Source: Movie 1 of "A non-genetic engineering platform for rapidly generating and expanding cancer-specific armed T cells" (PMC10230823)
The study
The authors culture human blood mononuclear cells with IL-2 and a bispecific antibody that binds CD3 on T cells and PSMA, a prostate cancer surface antigen, so that the T cells carry the antibody. They compare these with T cells cultured with the conventional anti-CD3 antibody OKT3.

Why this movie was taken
It is the comparison condition, T cells without bispecific antibody (apparently the OKT3-cultured T cells) together with LNCaP, a PSMA-positive human prostate cancer cell line. Cancer cells were seeded in 96-well plates and T cells added 24 h later, two per cancer cell. Single panel, greyscale transmitted light, no fluorescent marker, no labels, clock or scale bar. The methods give one image every 5 min for 10 h on a Cytation 3 reader; the file has about 181 distinct frames, more than that implies, so exact timing is unsure. Identified from the caption and file number; nothing printed in the frames confirms it.

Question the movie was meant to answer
How do these T cells move and behave around the cancer cells, and what happens to the cancer cells over time?

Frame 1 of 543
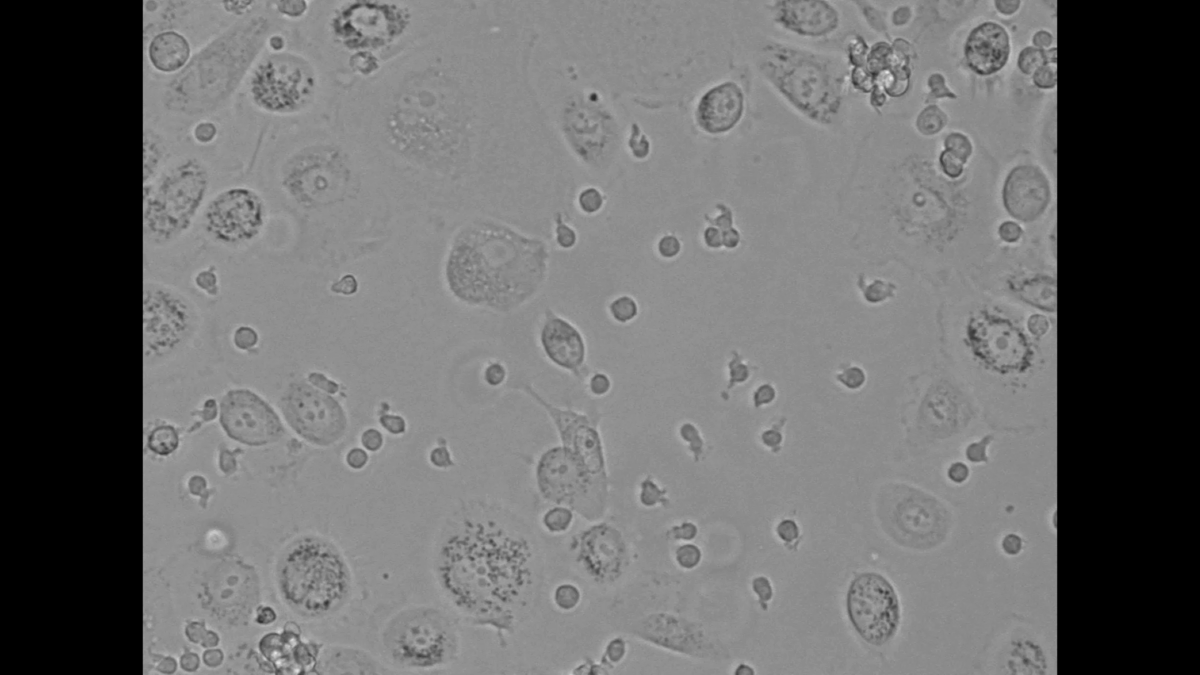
Two human cell populations share this well: large adherent LNCaP prostate cancer cells, which carry PSMA on their surface, and small T cells expanded with IL-2 and, apparently, OKT3. A T cell normally crawls by amoeboid movement, pushing actin at its front and trailing a uropod, and stops to build a synapse when its receptor finds a target. It can then release perforin and granzymes. OKT3 activates T cells through CD3 but gives them no grip on PSMA, so this condition tests how activated T cells search and whether they harm tumour cells without a bispecific bridge. Recognition through HLA remains possible, since the donor is probably mismatched.

At the start, most cancer cells are attached and look intact: many are thinly spread with a visible nucleus and nucleolus, while others are more compact or packed with dark perinuclear granules, probably vesicles or lipid, which alone do not show injury. Many T cells lie singly in open space; some are round, others polarised with a tail or ruffled protrusions, suggesting they are already motile. A few touch cancer cells, and two tight clusters of small cells could be T cells adhering to one another or gathered over a target. One frame cannot distinguish passing contact from a synapse.

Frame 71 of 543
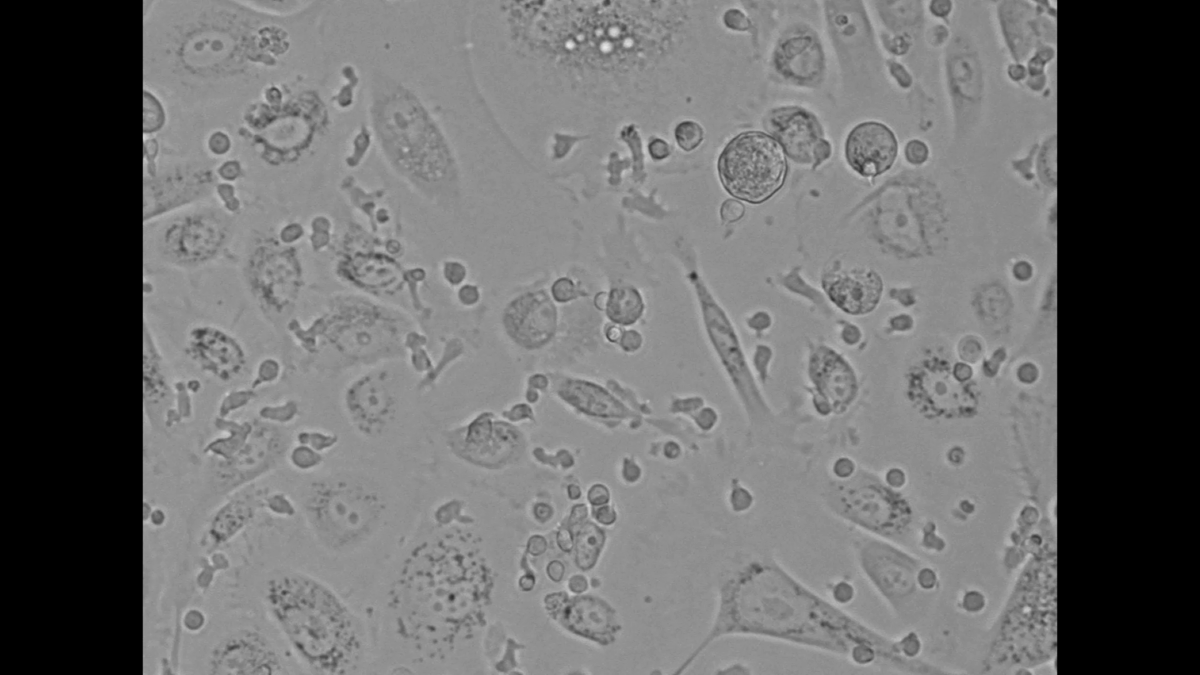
The T cells are searching actively, and they have been on the move since the first interval: some already had tails at the start, and now many are elongated, with broad fronts and trailing uropods, although round ones remain common. They crawl across and between cancer cells. The upper cluster crept as a group onto a thinly spread cancer cell, stretched into a chain over its edge, then broke up into separate motile cells. This favours T cells holding one another, probably through activation-induced integrins such as LFA-1, over a crowd fixed on a target. The spread cancer cell they crossed stays flat with a clear nucleolus, so these contacts caused no visible killing.

Other T cells gather around small cancer cells near the centre, where some are round and could be pausing in synapses, but PSMA is not their bridge here. LNCaP cells are also moving, and several have become spindle-shaped, which shows working adhesion and actin. Late in the interval, large refractile round cells lie near the top. The largest slid into view already round, so its rounding was not recorded; mitosis, detachment or early injury are all possible, and only respreading, division or collapse would tell.

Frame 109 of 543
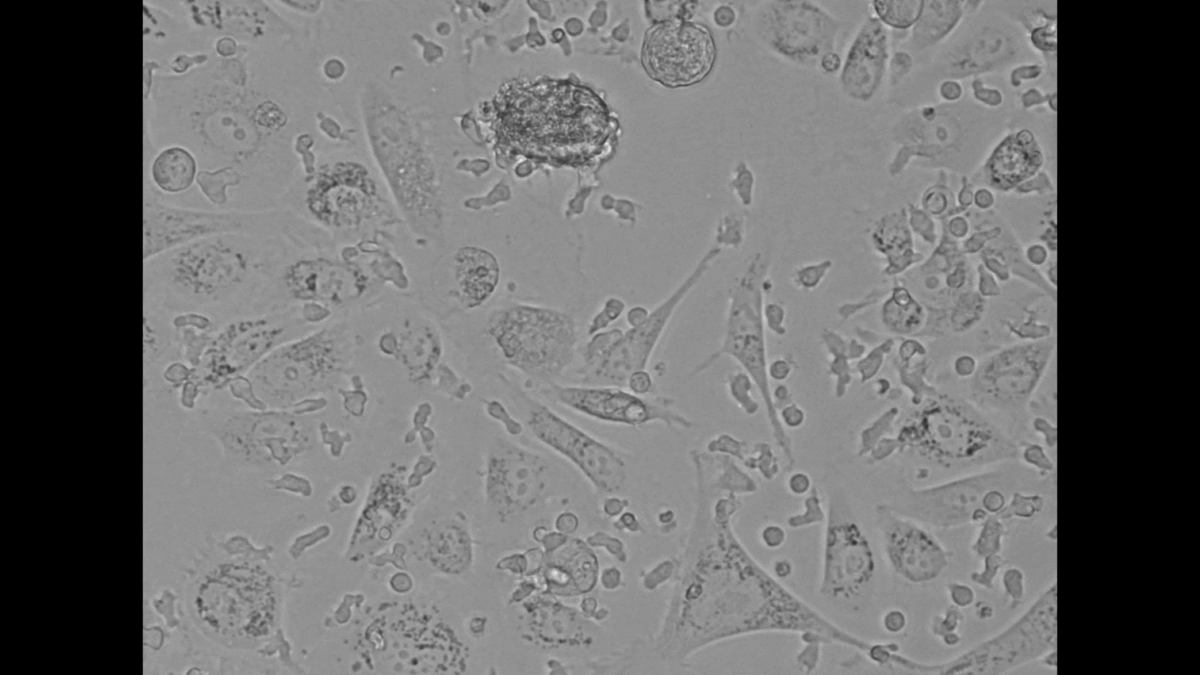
The first clear candidate for tumour-cell death appears here. The huge, flat, vacuole-rich cell at the top stays spread for most of the interval, then abruptly contracts into a dense, ragged, blebbed mass. Actomyosin contraction and loss of adhesion would produce this, as in apoptosis; mitotic rounding usually leaves a smoother outline. T cells lie at its edge, but no sustained crowd precedes the collapse, so killing by T cells, spontaneous death of an abnormal giant cell and detachment all remain possible.

Elsewhere, contact does not mean death. The small rounded cell near the centre, with several T cells attached, respreads and grows into a long spindle while T cells still touch it, so it survived. T cells keep crawling and turning over contacts, although a cluster persists around a compact lower cell that now holds a refractile body, possibly a vacuole or engulfed cell. The largest refractile round cell stays round without dividing, which makes ordinary mitosis less likely.

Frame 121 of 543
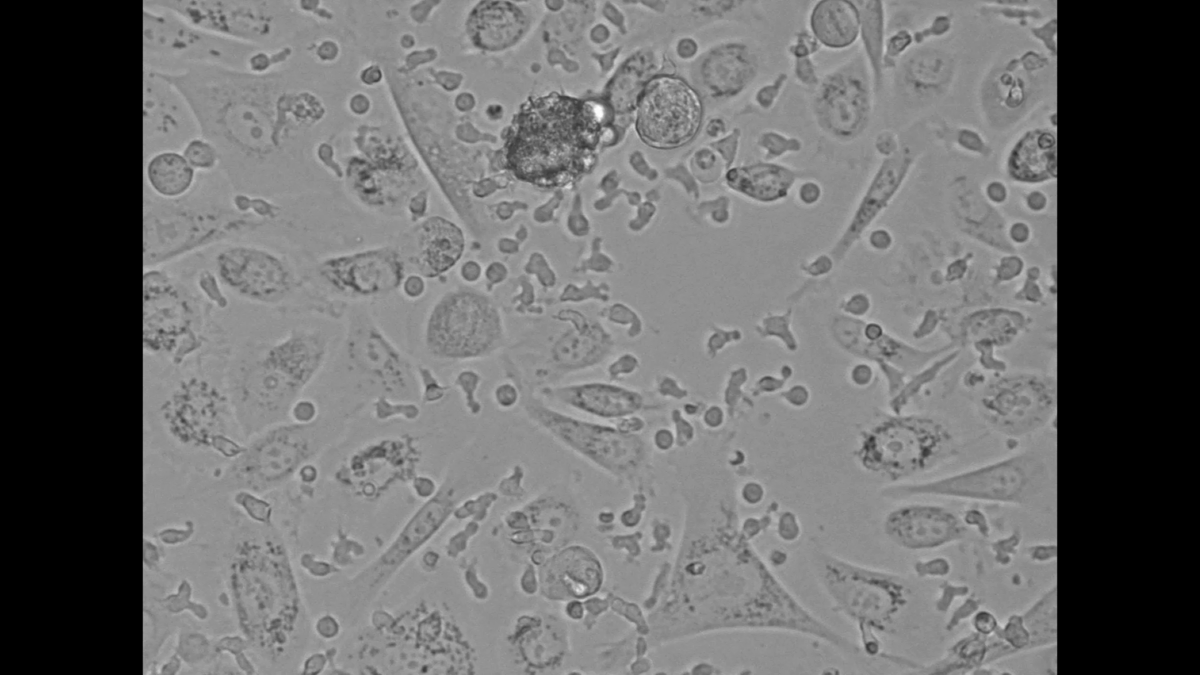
The collapsed giant cell keeps dying. Instead of respreading, it contracts into a smaller, darker mass while large refractile blebs swell on the side facing the round cell. Cortical contraction with membrane detaching from actin would produce this; apoptosis, perhaps turning necrotic, is now likelier than mitosis or simple detachment. What triggered it remains unclear, because T cells touch the mass and one stretches away from its edge, but no stable ring forms.

Many T cells now crawl through the space beside it, most polarised and rearranged from view to view. They could be exploiting open substrate or responding to signals from the dying cell; this movie cannot separate these.

Nearby tumour cells remain plastic. The central spindle withdraws its long process into an intact oval, while another cell below elongates. One angular, granular cell rounds into a smooth disc, which could be early mitosis or retraction. Around the lower round cell, the T-cell cluster loosens while its refractile body persists, so prolonged contact there has not yet caused collapse.

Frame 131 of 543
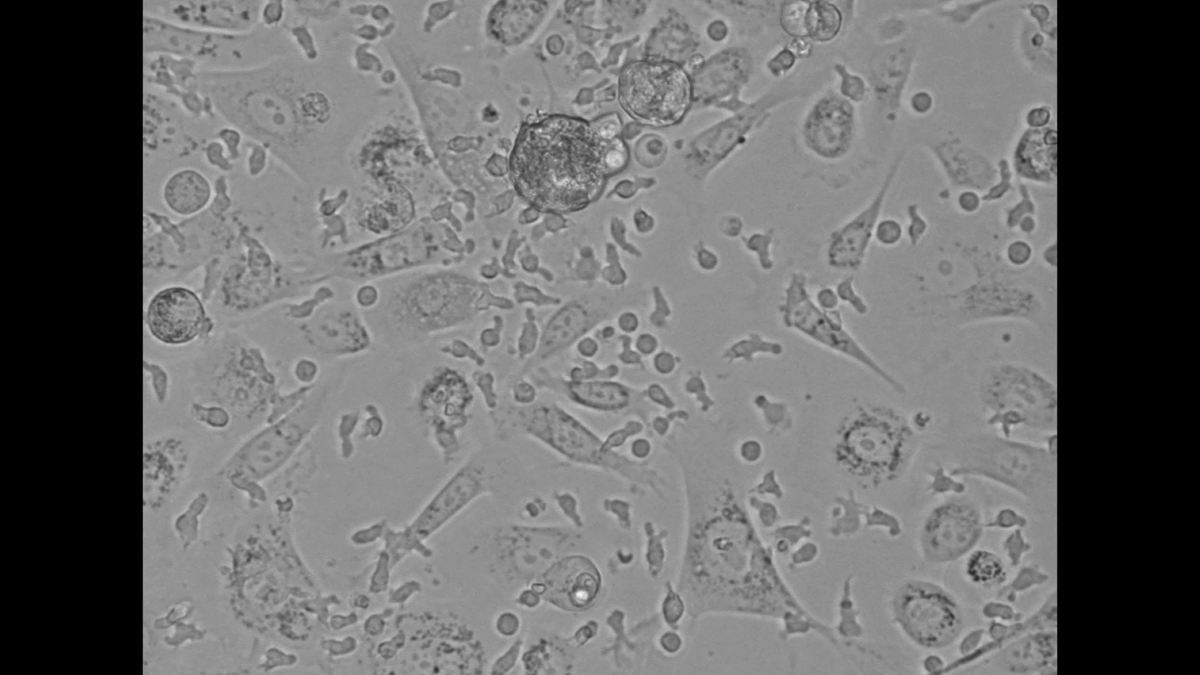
The dying giant cell changes from ragged and blebbed to a tight sphere: a smooth membrane now encloses its dense, granular content, and the refractile blebs merge at one side. Its blebs have probably fused as the membrane lifts off the failing cortex and water enters, as in secondary necrosis, although the membrane has not visibly burst. A few T cells stay at its lower edge while others keep crawling past, so a T-cell trigger is still unproven. T cells in the field are clearly more numerous than at the start, probably by settling or migrating in.

Near the top, an LNCaP cell apparently completes division: a smooth sphere crossed by a dark band, probably its chromosome plate, is replaced within one image by two similar-sized, overlapping spheres with small blebs beside them. Fragmentation is less likely because the two are matched and smooth.

The smooth disc beside the central cells flattens again into an irregular oval while T cells cross its edges. This was retraction, not early mitosis, and contact did not kill it.

A granular cell at the left margin now rounds into a refractile sphere, with unknown outcome. A shrunken, granular body, probably an already dead cell, drifts in from the right. The lower round cell keeps its refractile body inside a clear vacuole as fewer T cells touch it.

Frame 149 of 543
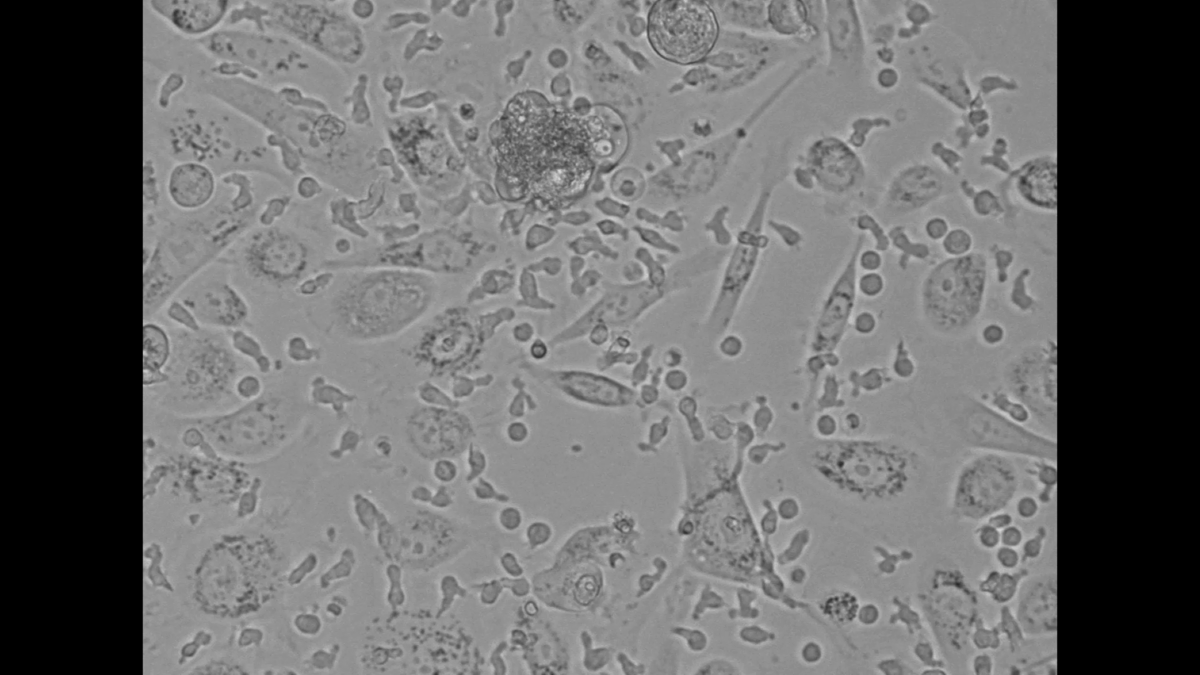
The dying giant cell has started blebbing again rather than bursting. Its smooth sphere breaks into lobes around much of the edge, while the merged bleb swells into a clear sac holding small vesicles. Renewed blebs need cytoplasm pushed out by contraction or osmotic swelling within a membrane that still holds, so my earlier reading of secondary necrosis was too early. More T cells collect along its lower side, but many are elongated and keep changing place. Because they gathered after the collapse, they may be drawn to the dying cell rather than its cause.

Living tumour cells keep remodelling. The right-hand spindle retracts to a small rounded cell, then extends again as a long spindle; the central granular cell flattens until its nucleus is clear, despite T-cell contact. T cells line the large triangular cell as it narrows, without collapse. Below, bright globules appear briefly beside the cell with the vacuole, which then looks lobed, perhaps overlapped by a neighbour; injury there is unresolved.

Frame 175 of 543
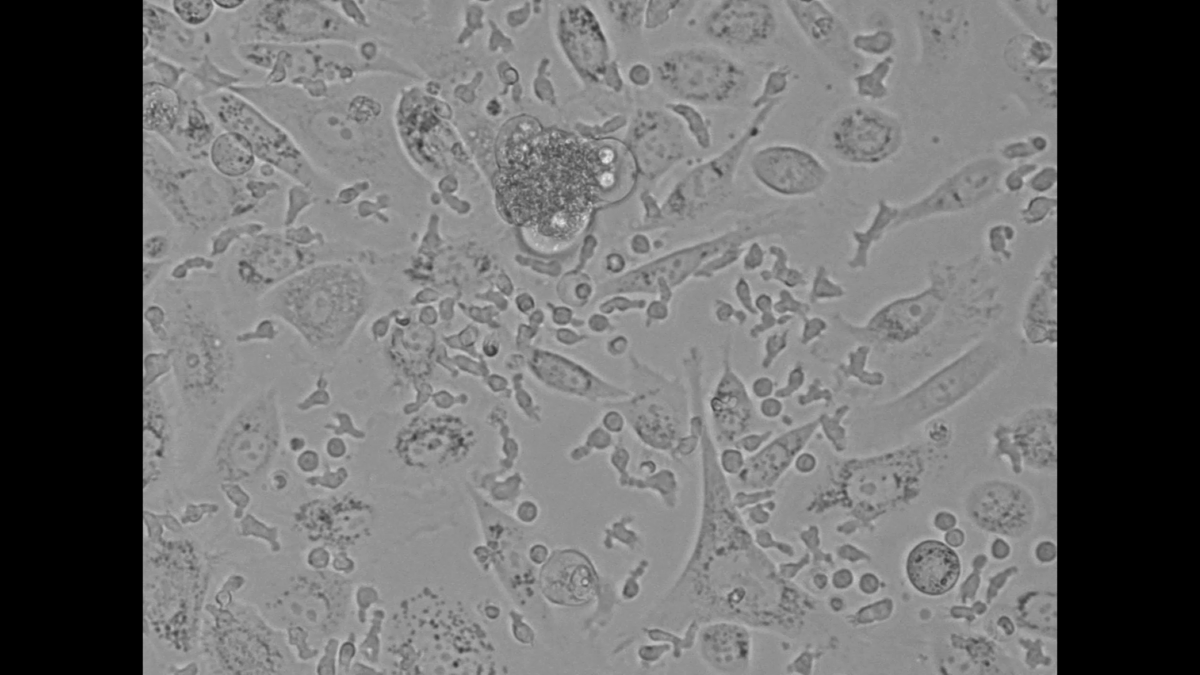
The giant cell's death is becoming more orderly. Its many small lobes merge into three large, smooth, clear blebs, two of them holding bright vesicles, while the granular core contracts. Fluid is probably filling membrane that has lost its cortical anchorage, and the membrane still appears to hold. The T cells along its lower side mostly disperse, and only a few elongated ones lie against the lower bleb. This weakens my suggestion that they were drawn there; passing traffic explains it as well.

Living LNCaP cells keep migrating. The central spindle moves toward the triangular cell, trailing a long process that it then withdraws, leaving a compact body. The triangular cell respreads into a broad fan despite T-cell contact. At lower right, a compact cell becomes a smooth refractile sphere and stays round, so mitosis or early injury is possible.

The cell with the vacuole rounds into a smooth disc beside a separate elongated cell, supporting overlap as the cause of its lobed look. No new collapse follows the many contacts.

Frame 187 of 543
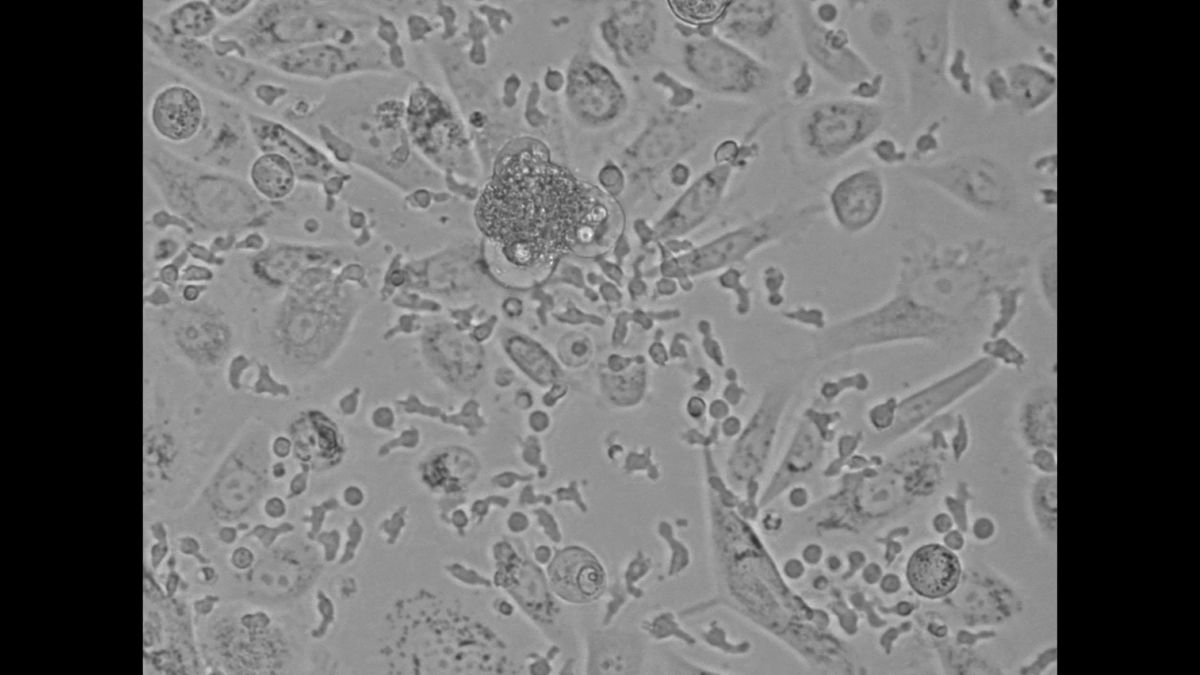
The LNCaP cells show how fast they can dismantle and rebuild adhesions without dying. Two spread, granular cells at lower left move past each other in opposite directions, then contract into compact bodies with their dark granules gathered toward one side. Rear retraction and organelle repositioning during migration probably explain this. T cells touch both cells, but early injury would need continued shrinkage or blebbing. The triangular cell narrows into a long wedge, while an oval cell at right draws out a tail, withdraws it and moves on.

The giant cell's clear lower bleb enlarges slightly, and its membrane still appears to hold. T cells gather again near its lower right side, but their changing shapes and positions still suggest traffic rather than fixed synapses.

Nearby, a small dark body stays centred in a pale disc as it drifts, perhaps a swollen dead cell with a condensed nucleus. The granular sphere at lower right still has not divided, making normal mitosis less convincing, while the vacuole and its enclosed body persist in the neighbouring intact disc.

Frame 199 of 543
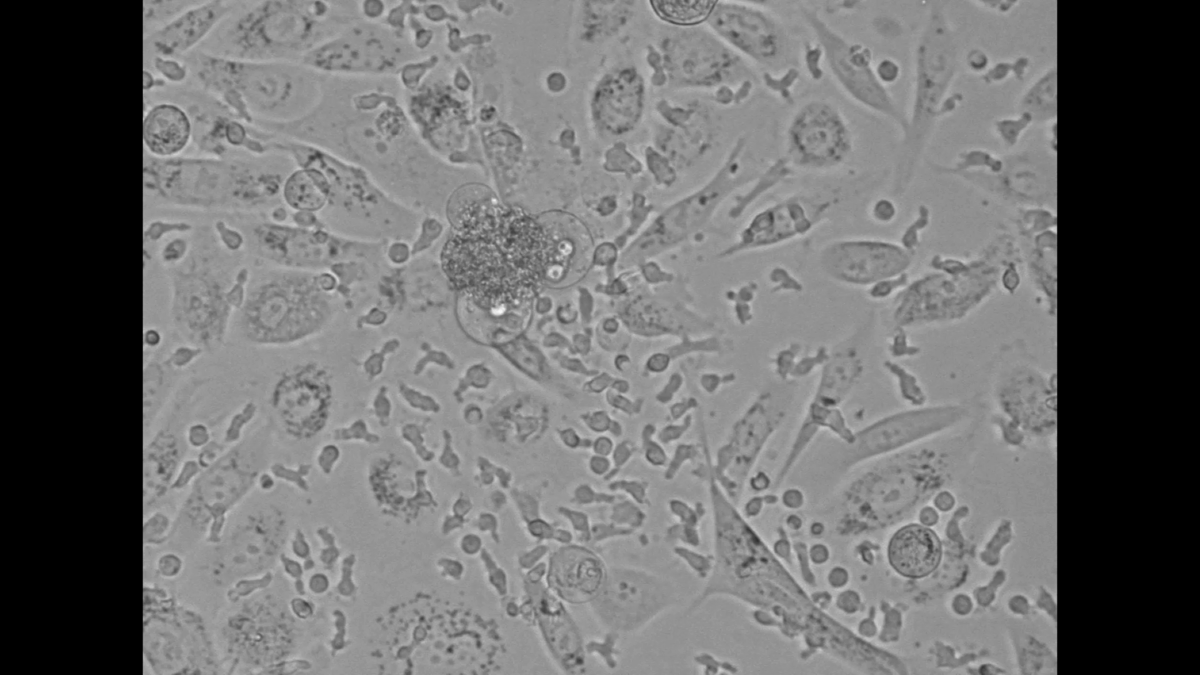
The two granular LNCaP cells at lower left settle the question of injury left open earlier: they respread, and their clumped granules disperse into looser arrangements around a clearer nuclear region. Reattachment and renewed cortical tension, with organelles redistributed along microtubules, probably explain this; dying cells would have kept shrinking. The fan-shaped cell at right contracts into a denser, granular body as its thin margin withdraws, while a neighbour of the vacuole-bearing cell spreads into a flat sheet.

The giant cell now carries larger, thinner-looking blebs, including one regrown on its upper side, and shifts slightly, suggesting weak anchorage. Fluid probably keeps swelling detached membrane that has not burst. A small round cell, probably a T cell, overlaps the lower bleb and then leaves, which fits transit better than a stable synapse.

A second granular mass drifts through from the top and out of view. It is probably a detached dead or dying cell, but its cause of death was not recorded here.

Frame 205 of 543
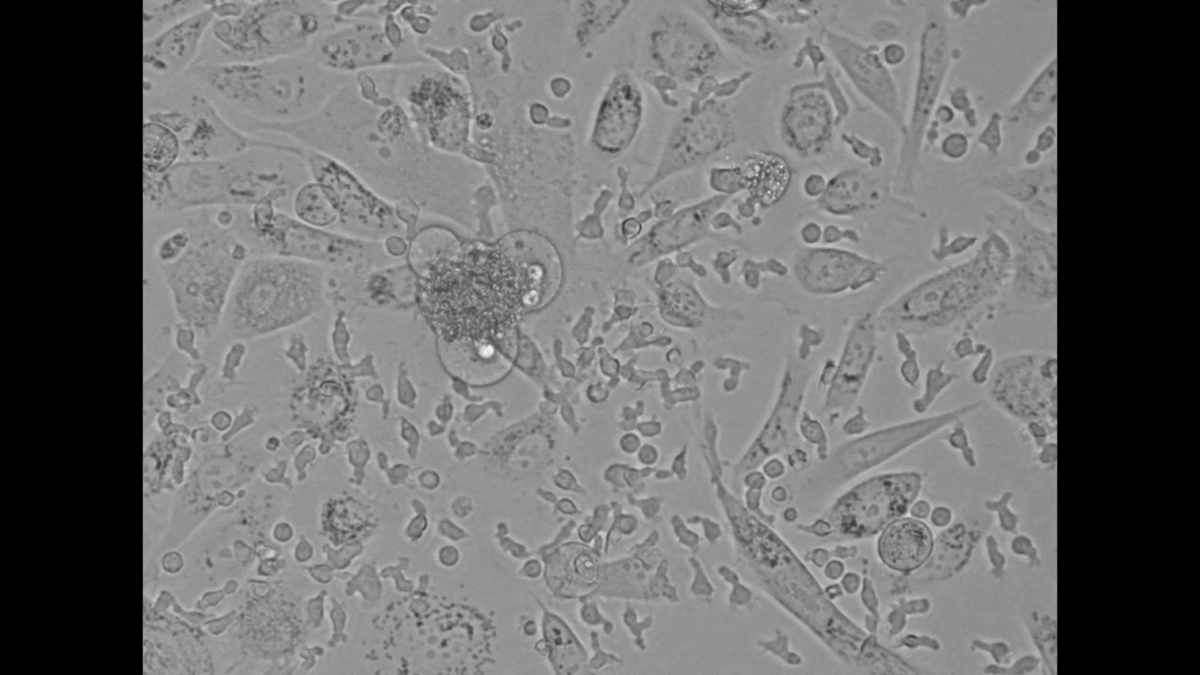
The dying giant cell is losing its hold on the substrate. Its granular core and blebs slide together past neighbours that stay put, uncovering more of the narrow cell beneath the lower bleb. This supports the weak anchorage suspected earlier, probably from failed integrin adhesion, with fluid flow or passing cells pushing it. The upper blebs enlarge while all three stay smooth and closed, so the membrane has still not visibly ruptured. T cells pass its lower edge without forming a ring.

Another granular, refractile body travels quickly from the upper right toward the centre with a small cell beside it. Passive drift of a detached dead or dying cell is likeliest; its death was not recorded here.

Attached LNCaP cells keep cycling their adhesions. The granular cell beside the undivided sphere contracts into a dense oval, the vacuolated spindle at right shortens and moves away, and the pale central cell stretches into an angular shape. No new collapse follows T-cell contact, though the dense oval needs watching for respreading.

